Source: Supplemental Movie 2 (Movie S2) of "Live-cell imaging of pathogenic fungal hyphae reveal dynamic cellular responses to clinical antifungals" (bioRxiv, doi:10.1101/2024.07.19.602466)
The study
The authors grow hyphae of Aspergillus fumigatus and Candida albicans in microfluidic chambers, perfuse Caspofungin (a cell wall-active echinocandin) or AmBisome (liposomal amphotericin B), and film the cells over hours.

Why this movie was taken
It is a close view of A. fumigatus hyphae (ATCC 46645) under continuous Caspofungin at the minimum effective concentration (MEC, given as 0.5 µg/ml). Spores were germinated and grown without drug first. Left panel: cytosolic YFP (shown in grey), used to follow fungal biomass, cell integrity and growth. Right panel: the matching DIC image. Yellow letters 'a' and 'b' mark two hyphae of interest. Fluorescence stacks (the methods give 7 slices, 3 µm apart) were projected by standard deviation and drift-corrected. One frame every 15 min; the printed clock gives time in Caspofungin, from 0.50 to 5.25 h. Scale bar 10 µm.

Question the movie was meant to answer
How do individual hyphae behave over hours in Caspofungin, in growth, cytosolic fluorescence and appearance in DIC, and do hyphae 'a' and 'b' behave alike?

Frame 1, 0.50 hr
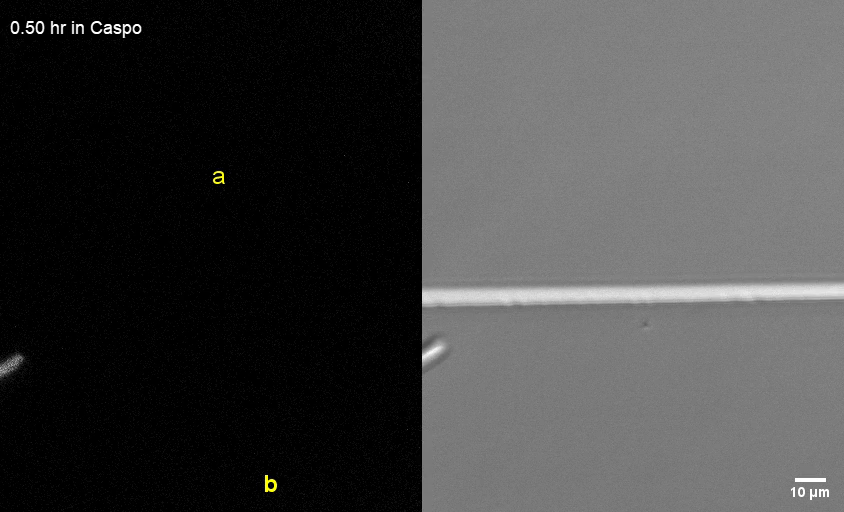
An Aspergillus fumigatus hypha is a walled tube that extends only at its apex. Vesicles deliver membrane and wall-building enzymes there, including the Fks1 β-1,3-glucan synthase, while turgor stretches the still-soft new wall and crosslinking of glucan and chitin stiffens it further back. Caspofungin inhibits Fks1, so the newest wall at growing tips should be weakened first. In other work on this species, echinocandins at the MEC stunt growth and burst some apices but rarely kill the whole colony, because septa can seal off damaged compartments and extra chitin can compensate. The cytosolic YFP tests this directly: an intact compartment keeps it, and a ruptured one loses it.

Half an hour into drug, a single hypha has its tip in the field, a tube roughly 4 µm wide entering from the left edge. YFP fills it to a smoothly rounded apex and DIC shows a refractile, unswollen outline, so this tip is intact so far; whether it is still extending cannot be judged from one frame. No hypha yet lies beside 'a' or 'b', so any that appear there will have grown under Caspofungin. The long bar in DIC carries no YFP and is probably a chamber wall.

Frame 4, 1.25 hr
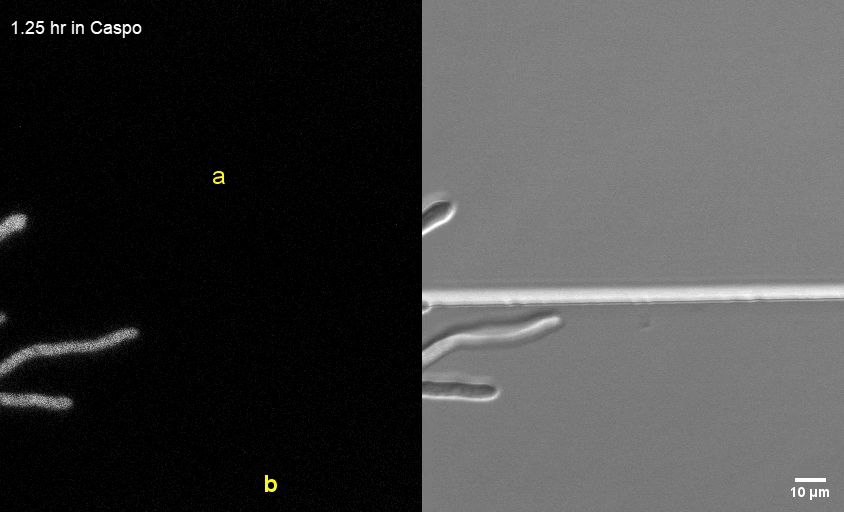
The apical growth machinery is still running more than an hour into Caspofungin, so any Fks1 inhibition has not yet stopped these tips from building load-bearing wall. The first hypha extends about 40 µm in 45 min, with no sign of slowing: its steps lengthen from roughly 10 to 16 µm per 15 min. Its gentle bends while staying tubular suggest that the growth axis wanders, but secretion remains focused at the apex. A second hypha below it advances steadily at about 10 µm per 15 min, and a fourth tip is just appearing beside the bar.

The hypha above the bar differs: its tip gains only about 3–4 µm in the last 15 min and looks broader than the shaft behind it. Turgor may be stretching glucan-poor apical wall sideways, an early echinocandin effect, although growth tilted in depth could also make it look short and wide. All visible compartments retain YFP, so none has lysed. Chitin compensation, older glucan or incomplete inhibition could be sustaining the faster tips.

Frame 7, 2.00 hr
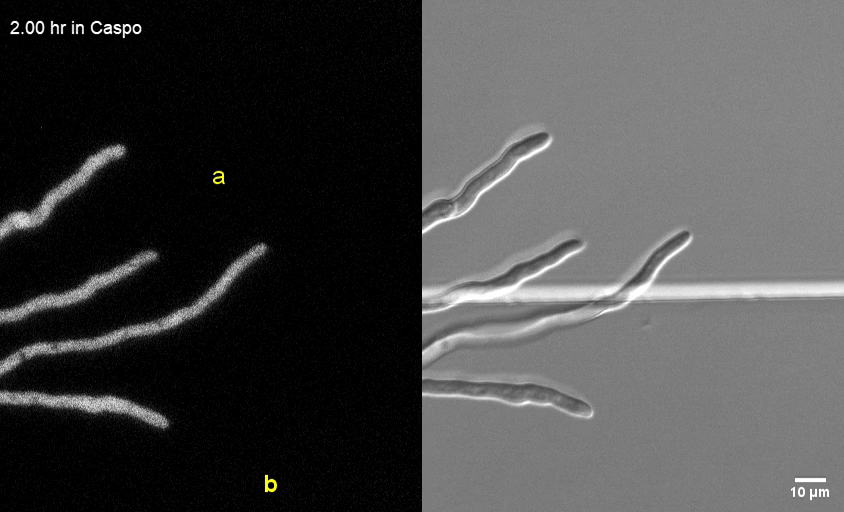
Apical growth is accelerating rather than failing at two hours in Caspofungin, so wall synthesis and turgor are still balanced at all four tips. The leading hypha's steps lengthen from about 14 to 19 µm per 15 min, and the hypha that was just appearing reaches about 20 µm.

The slow, broad upper tip has recovered: a narrower apex emerged at an angle and now extends about 17 µm per step, leaving a wide, YFP-bright kink behind. Its slowing was thus transient, probably a brief loss of focused secretion before polarity was re-established, though a bend in depth could also look bright and wide. The lowest hypha similarly widens behind its tip, then bends and speeds up to about 15 µm per step.

Small YFP-poor gaps in the leader's older shaft may be vacuoles, which exclude cytosolic protein; no compartment has lysed. The leader crosses the long bar without stopping, so the bar is not a full-height wall.

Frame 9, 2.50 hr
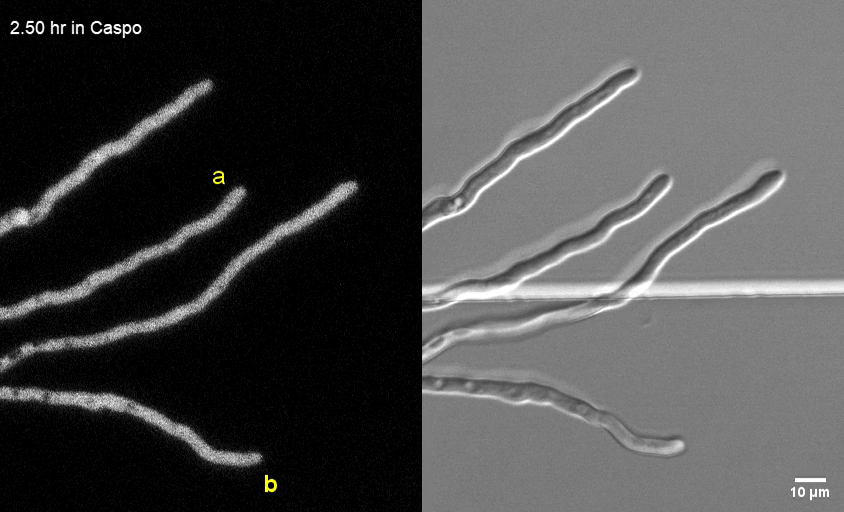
All four tips keep extending and stay tubular at 2.5 h in Caspofungin, so secretion remains focused at each apex, but the acceleration has not lasted. 'a' (the hypha that first appeared beside the bar) and the two others above 'b' advance about 19–20 µm in the first 15 min, then 15–16 µm. Such a shared dip could mean wall synthesis is starting to limit growth, or just normal pulsing; one step cannot decide.

'b', the lowest hypha, holds about 16–17 µm per step but turns sharply at its apex, so its growth axis moved without growth stopping. In DIC its newest segment looks paler, which a change in orientation or depth could explain.

Further back, round DIC inclusions and YFP-poor gaps now mark the older shaft of 'b', as in the leader. They are probably enlarging vacuoles, common in ageing hyphal compartments and not in themselves drug damage. YFP is retained throughout, so neither 'a' nor 'b' has lysed.

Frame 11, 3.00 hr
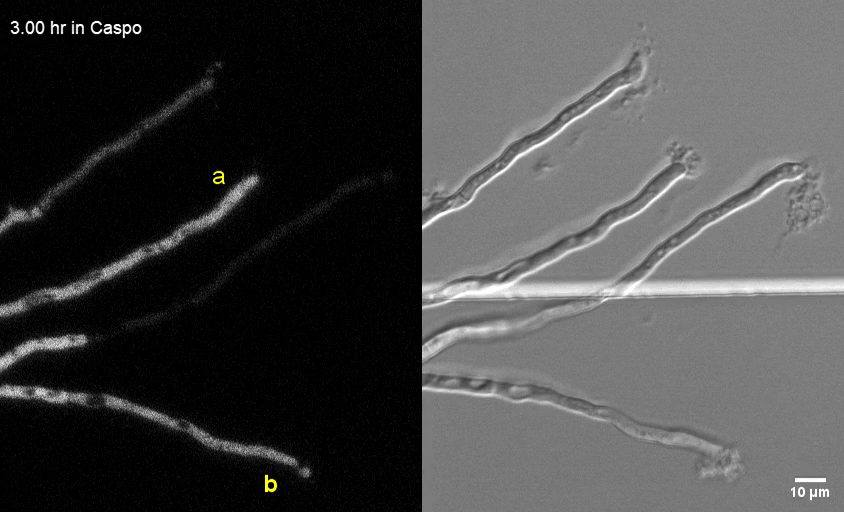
The wall fails at all four growing apices within half an hour, after more than two hours of tubular growth. Growth slows first where this can be seen: at 2.75 h the former leader and the uppermost hypha are still intact but their steps have fallen from about 15 µm to 3–5 µm, and 'b' makes roughly 10 µm. The earlier shared dip was probably the start of real decline. Turgor then probably bursts the glucan-poor tips. 'a' ruptures by 2.75 h and the others by 3.00 h, each leaving granular ejected cytoplasm in DIC.

Lysis does not drain each hypha equally. 'a' thins and loses about a third of its YFP along its whole visible length, so no septum in view protects it. By 3.00 h it widens and regains part of that YFP without its tip advancing, so it has probably resealed and begun to refill. In 'b' a cross-wall becomes visible in DIC far behind the tip. Width and YFP are unchanged behind it, while the apical compartment ahead narrows and loses about 40% of its YFP, with a small fluorescent bleb outside the tip.

The other two drain much further. The former leader keeps about a tenth of its YFP ahead of a sharp boundary, probably a septum, although DIC does not resolve one there. The uppermost hypha keeps about a quarter ahead of its old kink but stays brighter behind it, so a septum near the kink probably limits the loss. In this species Woronin bodies can close septal pores after injury (PMC5345055).

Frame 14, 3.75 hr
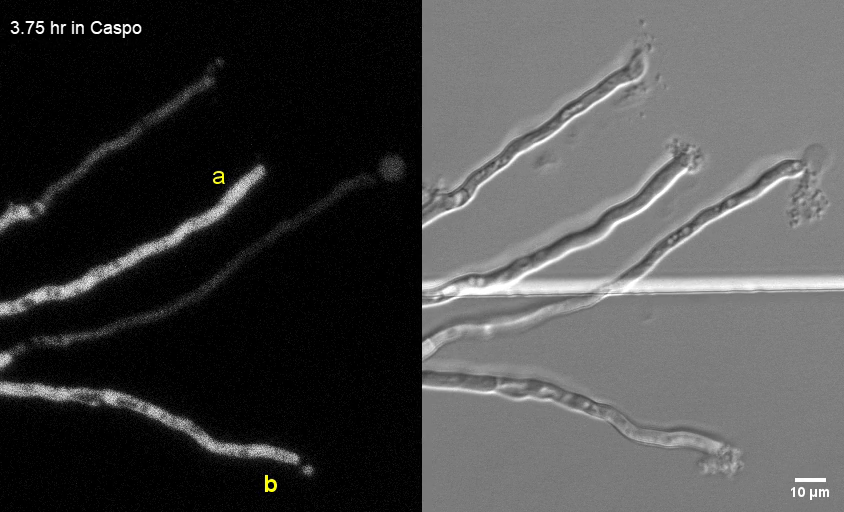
Sealing limits the damage only temporarily in the former leader. Its bright compartment holds against the emptied tube until 3.50 h, while a lateral bulge forms from 3.25 h and the end tapers and pushes about 2–3 µm forward, perhaps starting an intrahyphal tip. By 3.75 h the YFP boundary has jumped back about 25 µm, dilute YFP fills the old shaft, and the bleb at its apex, already visible in DIC, becomes fluorescent. This looks like a second lysis: either the plug failed or new, glucan-poor wall burst, releasing cytosol into the dead tube. The new boundary lies at a cross-wall visible in DIC, so a septum further back now holds.

'a' regains its pre-rupture YFP by 3.50 h, and its tip creeps only about 2–3 µm into its own debris by 3.75 h. That supports resealing and suggests very slow regrowth. 'b' has not extended, but its apical compartment widens from about 3 to 4 µm and climbs back to roughly 85–90% of its earlier YFP, consistent with sealing and recovering turgor. A YFP-poor vacuole enlarges just ahead of its septum at 3.25–3.50 h and then shrinks as YFP returns. The small fluorescent bleb outside the tip of 'b' persists, separate from the shaft. The uppermost apical compartment neither drains further nor recovers.

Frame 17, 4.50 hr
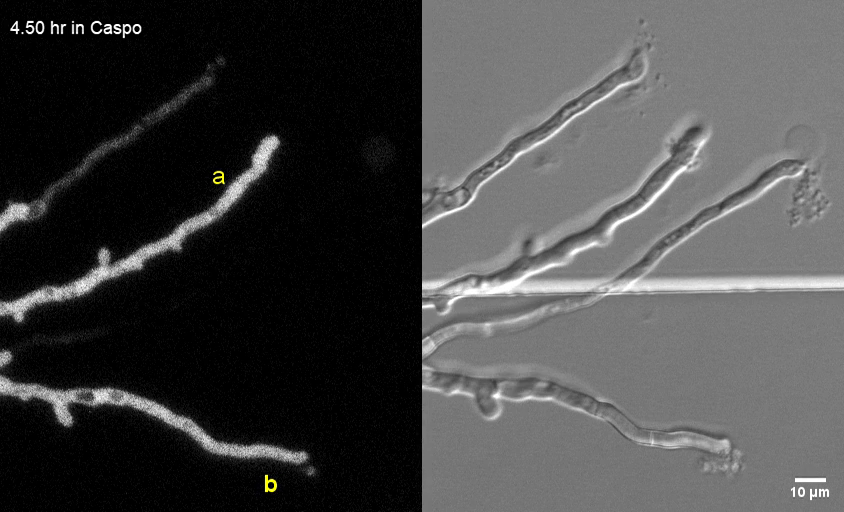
Both surviving hyphae have re-established polarised growth in drug, which confirms that the burst apices of 'a' and 'b' resealed. They begin in different places. 'a' restarts at its ruptured apex: a bulbous tip pushes out by 4.00 h, then elongates through its own debris at about 4 µm per 15 min, against 16–20 µm before lysis. Side outgrowths follow, one visible at 4.25 h and several by 4.50 h. 'b' branches first, at 4.00 h, from just behind the septum that had bounded its damage, so from the compartment that never lost its YFP. That branch reaches about 8 µm with a rounded end, while the old tip gains only about 2 µm, late. Stubby branches suggest lost apical dominance, with secretion redirected to new sites; compensatory chitin may help them hold.

The survivors also subdivide. Two new cross-walls appear in 'b' at 4.25 h, about 25 and 45 µm behind its tip, and one in 'a' is clear by 4.50 h, about 27 µm behind its tip, all with YFP on both sides. Closer septa are a known caspofungin response in this species (PMC11069582) and should make the next rupture cost less cytoplasm.

In the former leader, the apical bleb swells to about 10 µm by 4.00 h, then fades with the dead tube. A faint YFP step persists near the first boundary, perhaps a leaky septum or remnant plug. The bright compartment behind still holds. The uppermost tip shows no recovery.

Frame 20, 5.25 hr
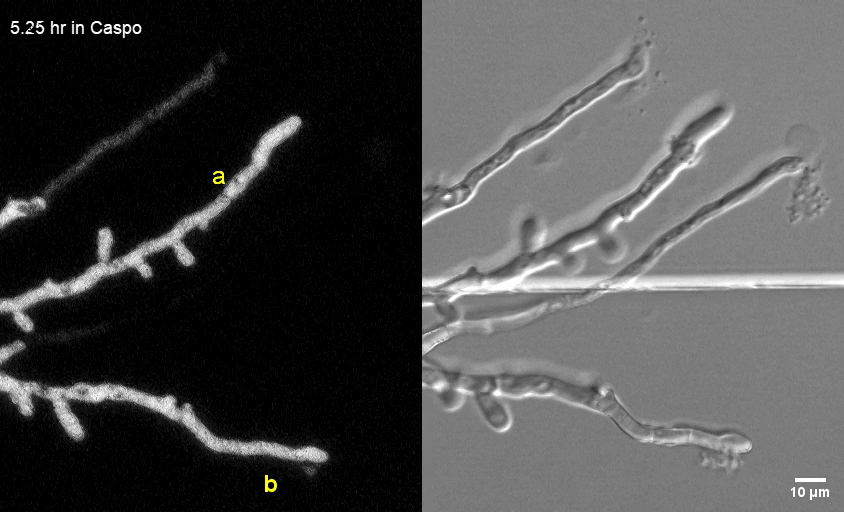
Both survivors are spreading growth over many apices rather than restoring one dominant tip. 'a' keeps elongating from its ruptured apex at a steady 3 µm or so per 15 min, while its side outgrowths become true short branches, the longest gaining about 6 µm over the interval. 'b' now steadily re-extends its own old tip, pushing a slightly swollen apex past the debris at about 2 µm per step; its first branch gains about 6 µm and a stub further back lengthens into a short branch. Two more buds in 'b' flank one of its new septa, so each neighbouring compartment starts its own apex. Septation continues too: by 5.25 h another cross-wall lies about 13 µm ahead of the one nearest the tip. All tips remain blunt, slow and YFP-filled, so growth is stunted but not halted.

The former leader's bright compartment sends a narrow YFP-filled process about 5–6 µm forward, in line with its emptied tube. This is probably intrahyphal growth, regrowth inside the dead wall. In the uppermost hypha, the living compartment becomes bright right up to its boundary, but the segment ahead stays dim.

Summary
*A. fumigatus* hyphae extend by building new wall at the apex, where turgor must be matched by glucan synthesis. Caspofungin inhibits that synthesis. Four tubular, YFP-filled hyphae nevertheless keep growing for about two hours, accelerating to 15–20 µm per 15 min by 2.0–2.25 h. Growth then falters, and between 2.5 and 3.0 h every apex ruptures and ejects granular cytoplasm.

Survival depends on where the damage is sealed. 'a' and 'b' lose only about 35–40% of their apical YFP, reseal at or near their burst tips and refill; in 'b' a septum also keeps the compartment behind untouched. The former leader loses its apical compartment, holds briefly, then lyses again by 3.75 h back to a septum further behind. The uppermost apical compartment stays dim from its rupture onward.

By 4.0 h the survivors are growing again, at only a few µm per 15 min, and from about 4.25 h they lay down new septa. By 5.25 h 'a' and 'b' carry several blunt branches and re-extended tips, while a narrow process projects into the leader's emptied tube. The system survives as stunted, multi-tipped, more finely divided growth.

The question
Hyphae in Caspofungin extend, slow, rupture, and then either reseal and regrow or lose the damaged compartment. 'a' and 'b' broadly behave alike: both burst (DIC debris at 3.00 h), dim to a similar extent, regain bright YFP to the old tip by 3.75 h, and regrow with branches and new septa by 5.25 h. They differ in detail. 'a' ruptures first, drains along its whole visible length, is back at its earlier YFP within 45 min, and regrows mainly from its burst apex, with branches following. 'b' drains only ahead of a septum, refills more slowly, leaves a small fluorescent bleb outside its tip, and branches first at 4.00 h from just behind that septum. Its old tip re-extends only from about 4.5 h.

The movie answers clearly for these two hyphae, but only partly in general. It follows four hyphae, has no drug-free comparison in the field, and its 15 min interval hides the rupture itself. In the study's companion no-drug movie, hyphae keep extending as intact tubes, which supports the drug as the cause. The other two hyphae show that recovery of the apical compartment is not universal.

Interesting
1. All four tips fail within about 30 min after long normal growth, and slowing precedes this. Wall weakness may accumulate to a threshold, but a common pressure, medium or illumination change could also act. Bursts in the companion Caspofungin colony are more spread out, which argues against one fixed delay. The timing here is certain, the cause is not. Faster imaging, drug-free controls in the same run, staggered drug starts and an Fks1-resistant strain would separate these.

2. Sealing works at two levels. The burst apex itself closes in 'a' and 'b', whose apical compartments refill and regrow, while septa bound the losses in 'b' and the former leader, and probably in the uppermost hypha. Septal plugging with regrowth from behind is known for echinocandins (PMC11069582); recovery of the burst compartment itself is less expected. I am confident that these apices closed, but how is a guess: coagulated cytoplasm, resealed membrane or new wall. Labelled Hex1, a *hexA* deletion, and membrane and septum stains would test it.

3. New tips and branches survive in the drug that burst the first apices, though blunt and slow, and new septa divide the survivors. Compensatory chitin or lower turgor could explain this, or slow growth itself may give the wall time to stiffen. The survival is clear up to 5.25 h, the mechanism speculative. Chitin staining, nikkomycin or calcineurin inhibition, a septation mutant and longer imaging would help.

